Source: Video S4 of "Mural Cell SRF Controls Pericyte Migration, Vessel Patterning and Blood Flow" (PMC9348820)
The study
The authors delete the transcription factor SRF in mural cells (pericytes and vascular smooth muscle cells, which surround the endothelial tube of blood vessels) of mice, using tamoxifen-inducible Pdgfrb-CreERT2 and floxed Srf, and study the retinal vasculature. For the in vivo eye imaging, tamoxifen was given to newborns at postnatal days 1 to 3, and eyes were examined at 3, 4 and 8 weeks.

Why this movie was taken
It looks at retinal vessels in living animals by scanning laser ophthalmoscopy (SLO). Left panel: control (Ctrl). Right panel: mural-cell Srf knockout (Srf-iMCKO). The images are greyscale, labelled IR 30° (infrared, 30-degree field) and OD (right eye), apparently without a fluorescent marker. The two panels are separate recordings, dated 08.04.2020 and 09.04.2020. Scale bars 200 µm. The exact age in this movie is not stated (the related figure shows 4 weeks). No clock is printed and the frame interval is not given. Individual arteries and veins are not labelled.

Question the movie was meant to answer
How do the retinal vessels look and behave over time in the living eye, with and without SRF in mural cells?

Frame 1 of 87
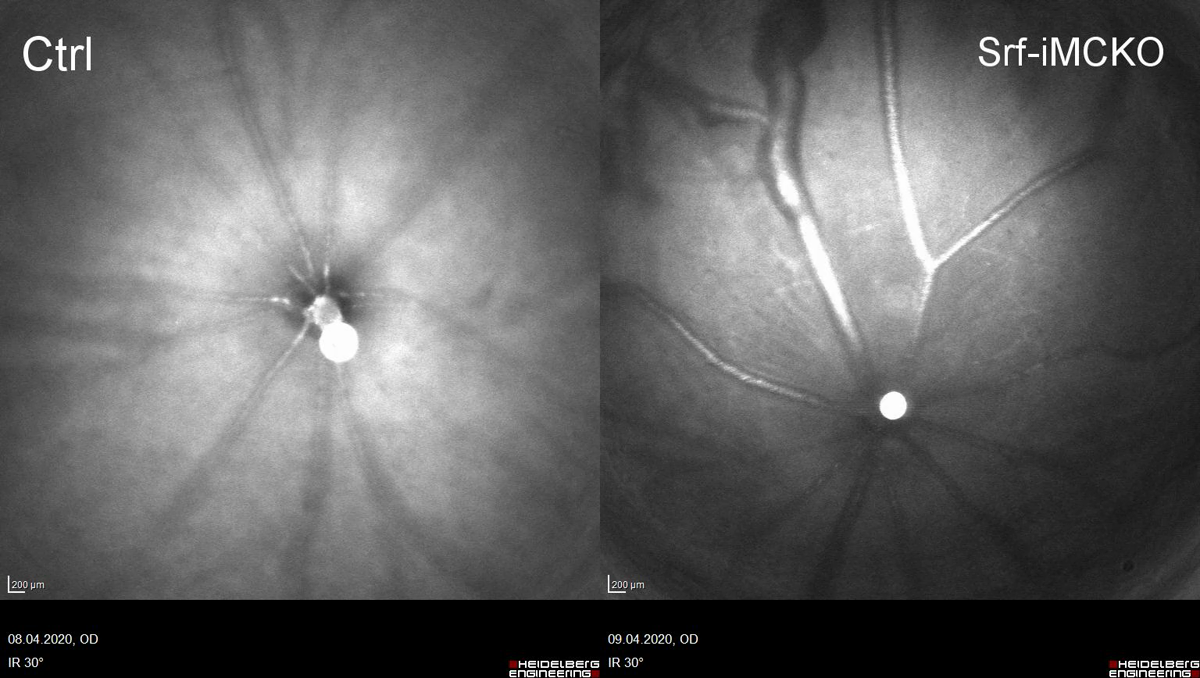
The retinal circulation enters and leaves the eye at the optic nerve head, where arteries and veins radiate across the inner retina and connect through capillaries. Endothelial cells form each tube and mural cells wrap it: smooth muscle cells on arteries hold tone against each pressure pulse, while veins have a thinner, less contractile coat and pericytes support the capillaries. In smooth muscle elsewhere, SRF working with myocardin-family cofactors drives contractile genes such as smooth muscle actin and myosin, and deleting it from mouse vascular smooth muscle weakened arterial contraction and widened the aorta [PMC12002835]. Deleting it after birth therefore tests whether retinal vessels keep their calibre and withstand pulsing blood without that program.

In the control, faint, slightly defocused vessels of moderate, fairly even calibre run outward from the nerve head. In the Srf-iMCKO eye, one large vessel is roughly one and a half to two times as wide as these and uneven: it seems to pinch between two brightly reflecting stretches and widens peripherally into a dark bulge. A neighbouring forked vessel and a curving one reflect strongly, but the forked one is no wider than control vessels. One very wide vessel fits a wall that has lost tone and yielded to pressure, though whether it is an artery or a vein remains uncertain. Without a marker, contrast comes from reflection and absorption by wall and blood, and the two eyes are focused differently, so brightness says little about wall composition. One frame cannot yet show pulsation or flow.

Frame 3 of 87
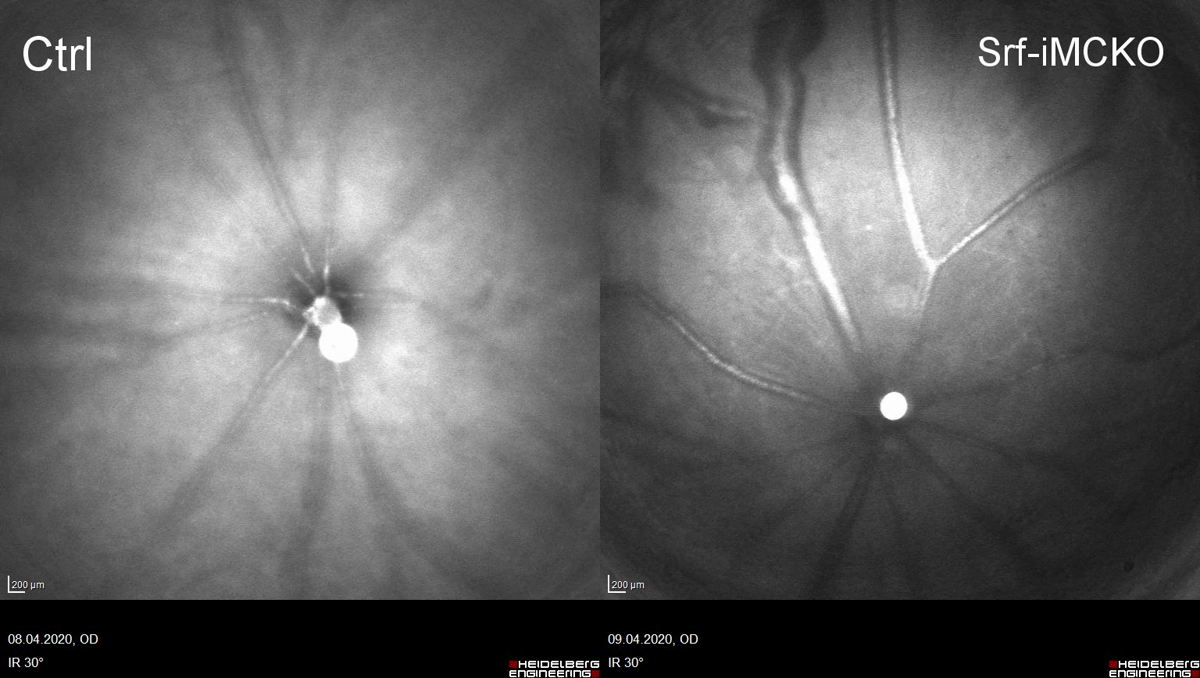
The mutant vessels begin to lose their wall reflex together while keeping their course. In the widest Srf-iMCKO vessel the change is slight: the two reflecting stretches dim a little and run more nearly together, so the pinch between them looks softer, and the side branch farther out loses part of its reflex. The forked vessel fades more, by roughly a third along its long limb, and the curving vessel ends dimmer too. This is therefore a change shared by several vessels, not one confined to the widest.

Sharing does not settle the cause. All these vessels have mural cells without SRF and receive the same pulse, so poorly supported walls could relax together as pressure falls; a small change in eye tilt or focus could also dim every reflex at once. A pulse is not yet established; that needs the change to return and repeat.

Control vessels show no clear calibre change and their retina stays still. The pinch seen in the first frame is probably in part a pattern of the wall reflex, not only a fixed narrowing.

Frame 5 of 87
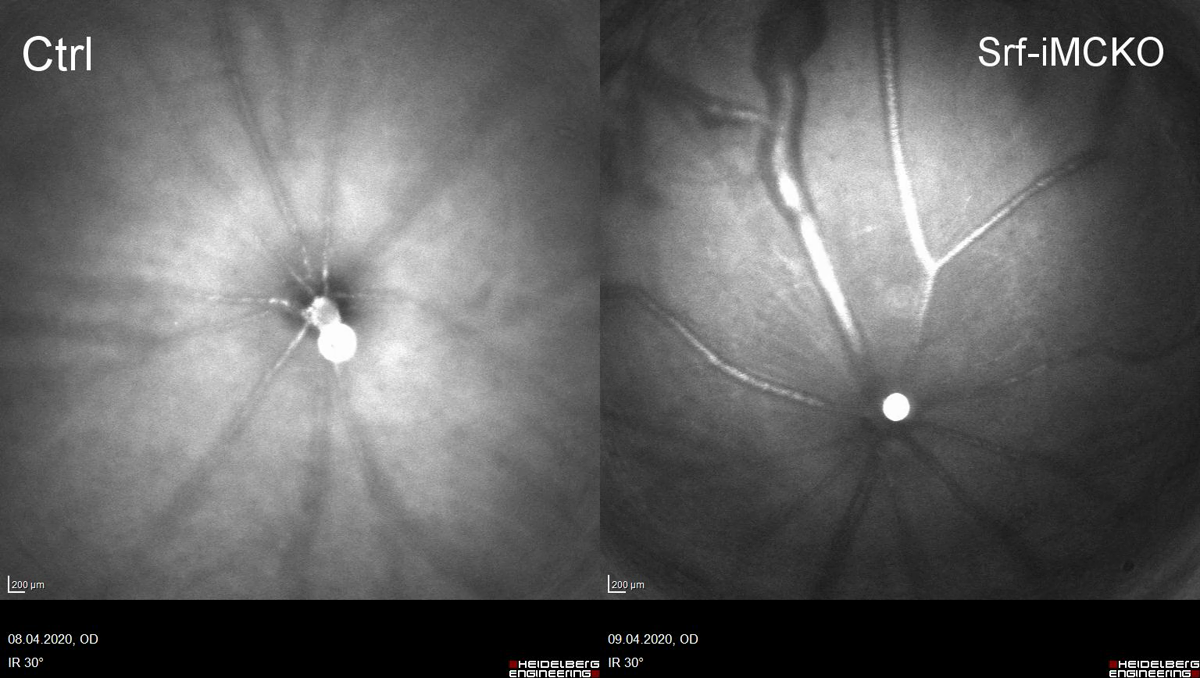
The mutant vessels complete one full cycle, and its two halves are unequal: the reflexes fade over about three frames, then the widest and forked vessels regain theirs within a single frame. In frame 4 the widest Srf-iMCKO vessel has lost about a quarter of its reflex contrast and its two bright stretches almost merge; by frame 5 they are bright and separate again with a sharp waist between them, and the side branch and forked vessel are bright too. The curving vessel recovers first, already in frame 4.

A fast return and slow decline is the shape expected if an arterial pressure wave stretches compliant walls, which then relax, and the dark outer margins do look slightly farther apart when the reflexes return. The difference is only a few per cent of the widest vessel, so a sudden change in eye tilt or focus could also produce it. A single return is not yet a rhythm, and without a frame interval it cannot be matched to heartbeat or breathing.

Control vessels keep their calibre, and the peripheral bulge in the mutant persists, suggesting lasting dilation beneath any rapid change.

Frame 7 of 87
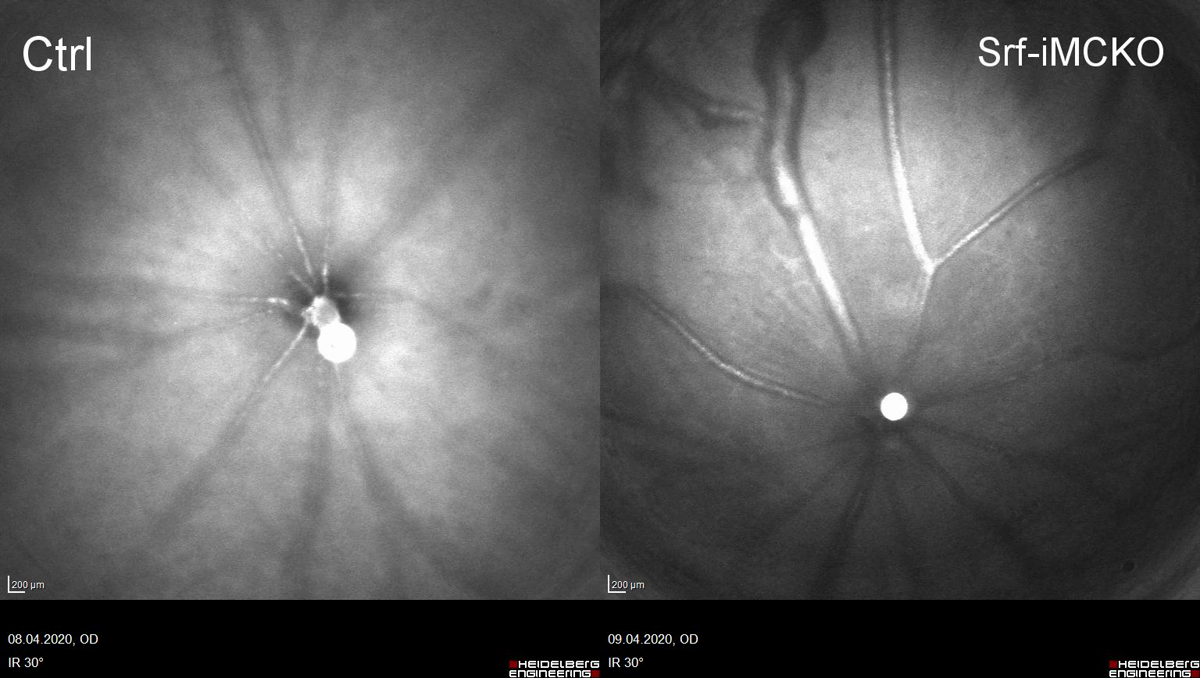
The mutant vessels stay bright for one more frame and then start a second fade. Between frames 6 and 7 the two bright stretches of the widest Srf-iMCKO vessel dim slightly, with the waist still recognisable, while the forked and curving vessels fade more strongly. The dark outer margins draw in by no more than a few per cent, so no large wall movement accompanies the fade.

A fade shared by several vessels has two readings that this movie cannot yet separate. The whole eye may tilt or change focus; or the vessels, all lacking mural SRF and all fed by the same heart, may relax together between pulses. One observation counts against sideways eye movement as the trigger: in frame 6 the whole mutant retina slides slightly sideways, yet the reflexes stay bright and fade only as it settles back.

The lasting features, the irregular calibre and peripheral bulge, still fit a wall with poor contractile support. Control vessels keep their calibre and position.

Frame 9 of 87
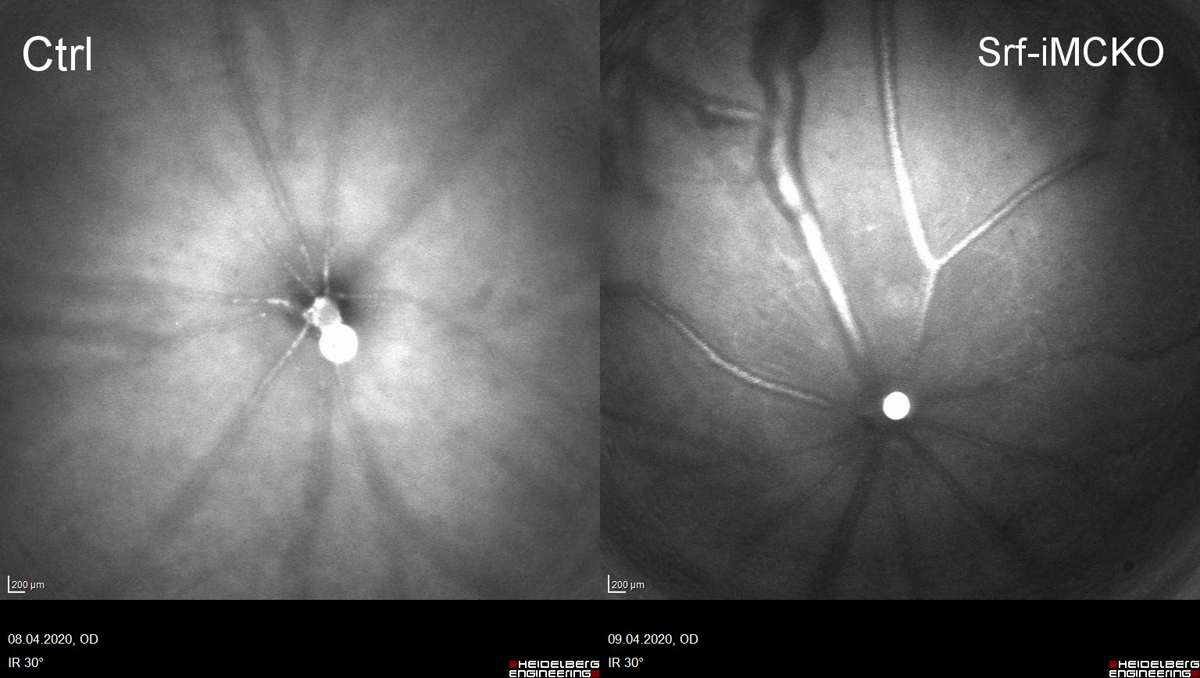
The mutant vessels complete a second fade and recovery, four frames after the first, so the behaviour begins to look rhythmic. The curving vessel brightens first, in frame 8, while the widest Srf-iMCKO vessel is still subdued; by frame 9 both of its bright stretches, the side branch and the forked vessel are bright again.

The peripheral part of the wide vessel, including the dark bulge, leans sideways in frame 9. The long limb of the forked vessel leans the same way by the same amount, while the retina nearer the nerve head shifts slightly in the opposite direction. A buckling wall would move one vessel; a lean shared by everything at the same distance points to the eye moving while the scanner swept down the retina. The lean is therefore not evidence of a weak wall.

The control retina moves as well: in frame 8 all of it jumps a little sideways and by frame 9 it is back, with its vessels unchanged in calibre. A brief jerk of the whole eye of this kind probably comes from a breath.

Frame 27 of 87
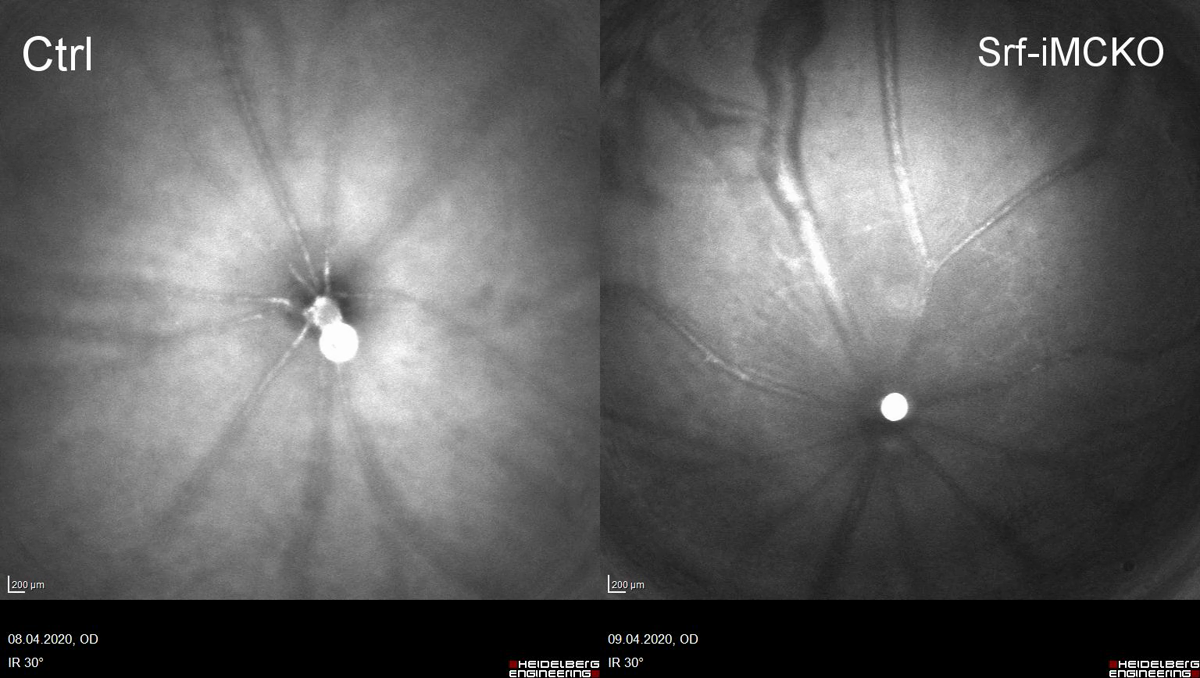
The mutant retina is cycling rather than progressing: after two more recoveries, at frames 17 and 23, the widest Srf-iMCKO vessel has the same bends, waist and peripheral dark bulge. Its calibre defect therefore outlasts the rapid changes, as expected if mural cells lacking SRF's contractile program fail to hold tone.

The cycle is irregular. Reflexes collapse over frames 11 to 15 to about a third of their contrast in the widest vessel, which turns grainy and loses its waist; the forked vessel regains its reflex in frame 16 and the widest in frame 17. After the next return, at frame 23, the reflexes fade again over four frames. Each return brings the dark outer margins slightly farther apart, by about 4% in the widest vessel, a small distension or an effect of focus.

Both retinas also make brief whole-field shifts, probably breaths: around frames 14 and 24 in the control, 13 and 20 in the mutant. In the mutant these fall within fades, but the returns come at varying delays after them, so breathing may deepen a fade without setting the rhythm. A heartbeat sampled too sparsely could add to it. Control vessels keep their even course, and their reflexes near the nerve head vary by only about a tenth.

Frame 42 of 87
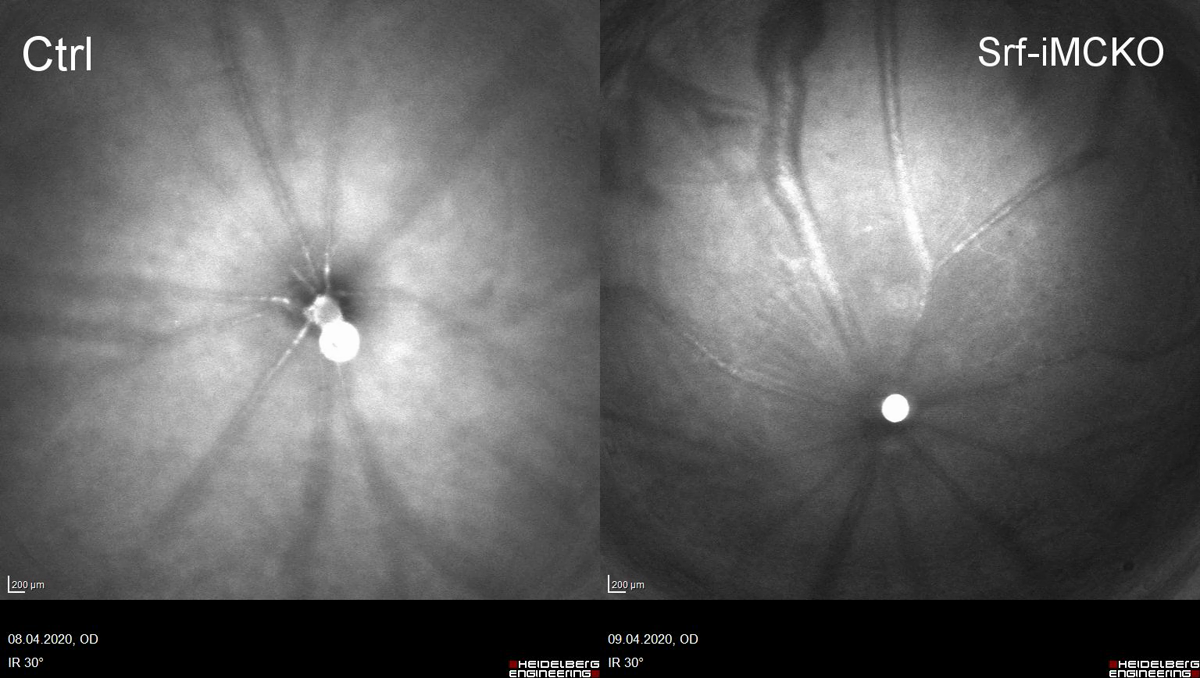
The mutant vessels have held the same remodelled form. The widest Srf-iMCKO vessel keeps its bends, waist and peripheral dark bulge, with no further widening or new outpouching, so its lumen looks chronically enlarged rather than actively dilating during the recording. That fits mural cells that can no longer generate enough contractile tone, although direct loss of tone and slower wall remodelling cannot be separated here.

The rapid change becomes almost regular for a while. The wide, forked and curving vessels brighten together at about frames 29, 33 and 37, four frames apart, each time with a slow fade and a quick return, and then fade without a return from frame 38 to 42. Near the nerve head, fine converging streaks, possibly nerve fibre bundles, stand out more as the vessels fade, so focus or tilt probably changes.

Breathing alone explains this poorly. A small shift of the whole mutant retina at frame 35 leaves the reflexes bright, and the last fade begins well before any new shift. A four-frame rhythm could be a sparsely sampled heartbeat acting on the walls or on the whole retina. The dark outer margins narrow slightly as the reflexes fade, too little to decide. The control retina again shifts as a whole, around frames 32 and 40, with vessels of unchanged calibre.

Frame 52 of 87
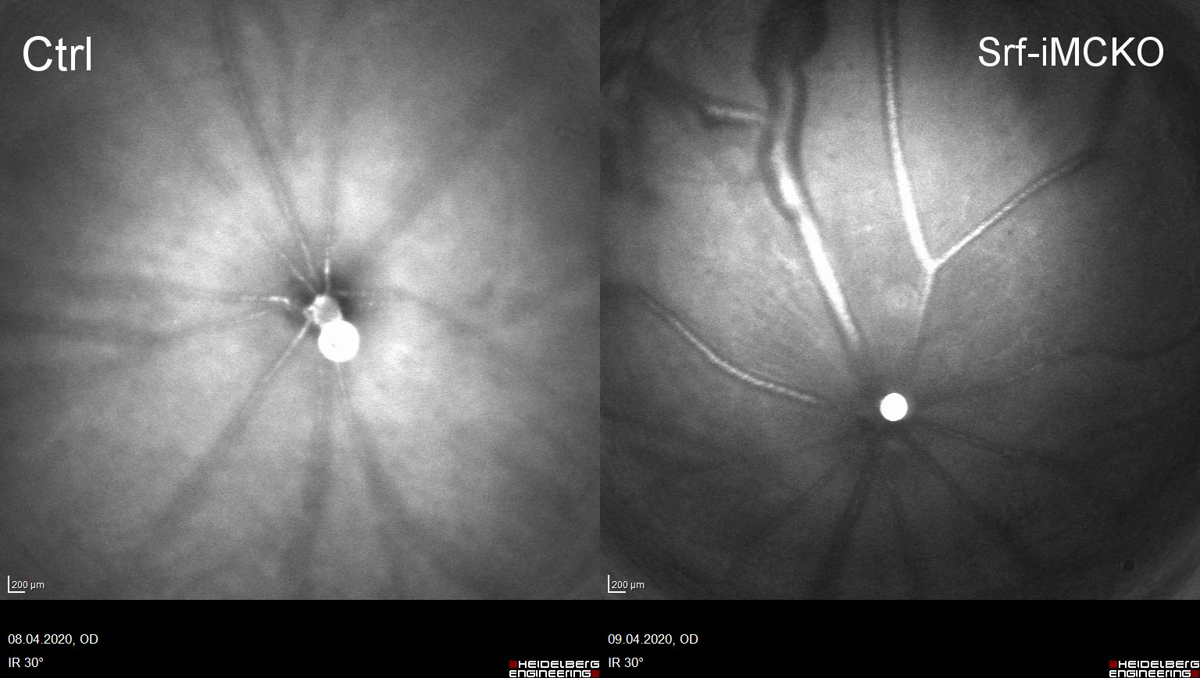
The Srf-iMCKO vessels show no lasting change over this interval. Whenever the reflexes return, the widest vessel has the same waist, bends and peripheral bulge, and the neighbouring vessel forks at the same place. This stability again points to an established calibre defect, consistent with mural cells that lack enough contractile support.

The reflexes return twice, and both times the vessels are out of step. In frame 45 the forked and curving vessels are already bright while the widest vessel has only a thin, subdued reflex and an indistinct waist; it catches up in frame 46. The same order is seen in frames 51 and 52. A tilt sweeping across the retina could produce this one-frame lag, and so could a pressure wave that stretches the widest, most compliant vessel later. As the vessels fade, fine branching structures between them and a rounded feature near the fork become clearer, probably because focus moves to another depth.

Small whole-retina shifts, probably breaths, occur in the mutant at frames 43 and 50, each during a fade and about two frames before the return. Breathing may therefore help to shape these two cycles, without excluding a pulse. The control retina shifts near frame 49; its vessels keep their calibre.

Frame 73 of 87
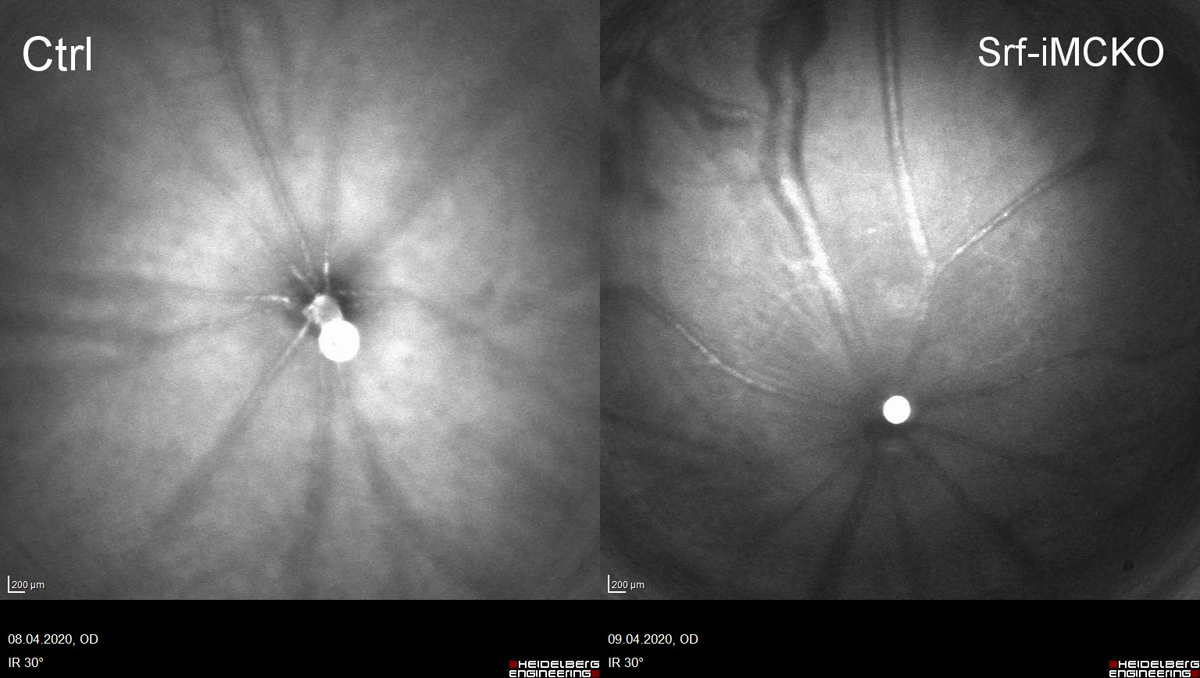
The Srf-iMCKO vessels are still in the same remodelled state: the widest vessel keeps its course, its large dark blood column and its peripheral bulge, with no clear further dilation or new outpouching. This persistence fits a lasting loss of mural support, probably too little contractile tone combined with slower wall remodelling, rather than vessels giving way during the recording.

The reflexes cycle asymmetrically four times, returning near frames 56, 60, 65 and 69 after slower fades, then fading again from frame 70 to 73. At the dim end, the wide vessel's waist nearly disappears, its side branch loses its bright line, and the long limb of the forked vessel shows paired dark margins around a thin reflex. The apparent waist therefore owes much to reflection, and calibre is better judged from the dark outer edges. These spread by only a few per cent when the reflexes return, so any wall pulse is small or partly hidden.

Returns every four to five frames come faster than the small shifts of the whole mutant retina, at about frames 58, 67 and 73. Breathing is thus unlikely to set each cycle; a sparsely sampled heartbeat moving the walls, or the whole retina in depth, fits at least as well. The control retina shifts around frames 57 and 66 without a comparable cycle of its reflexes.

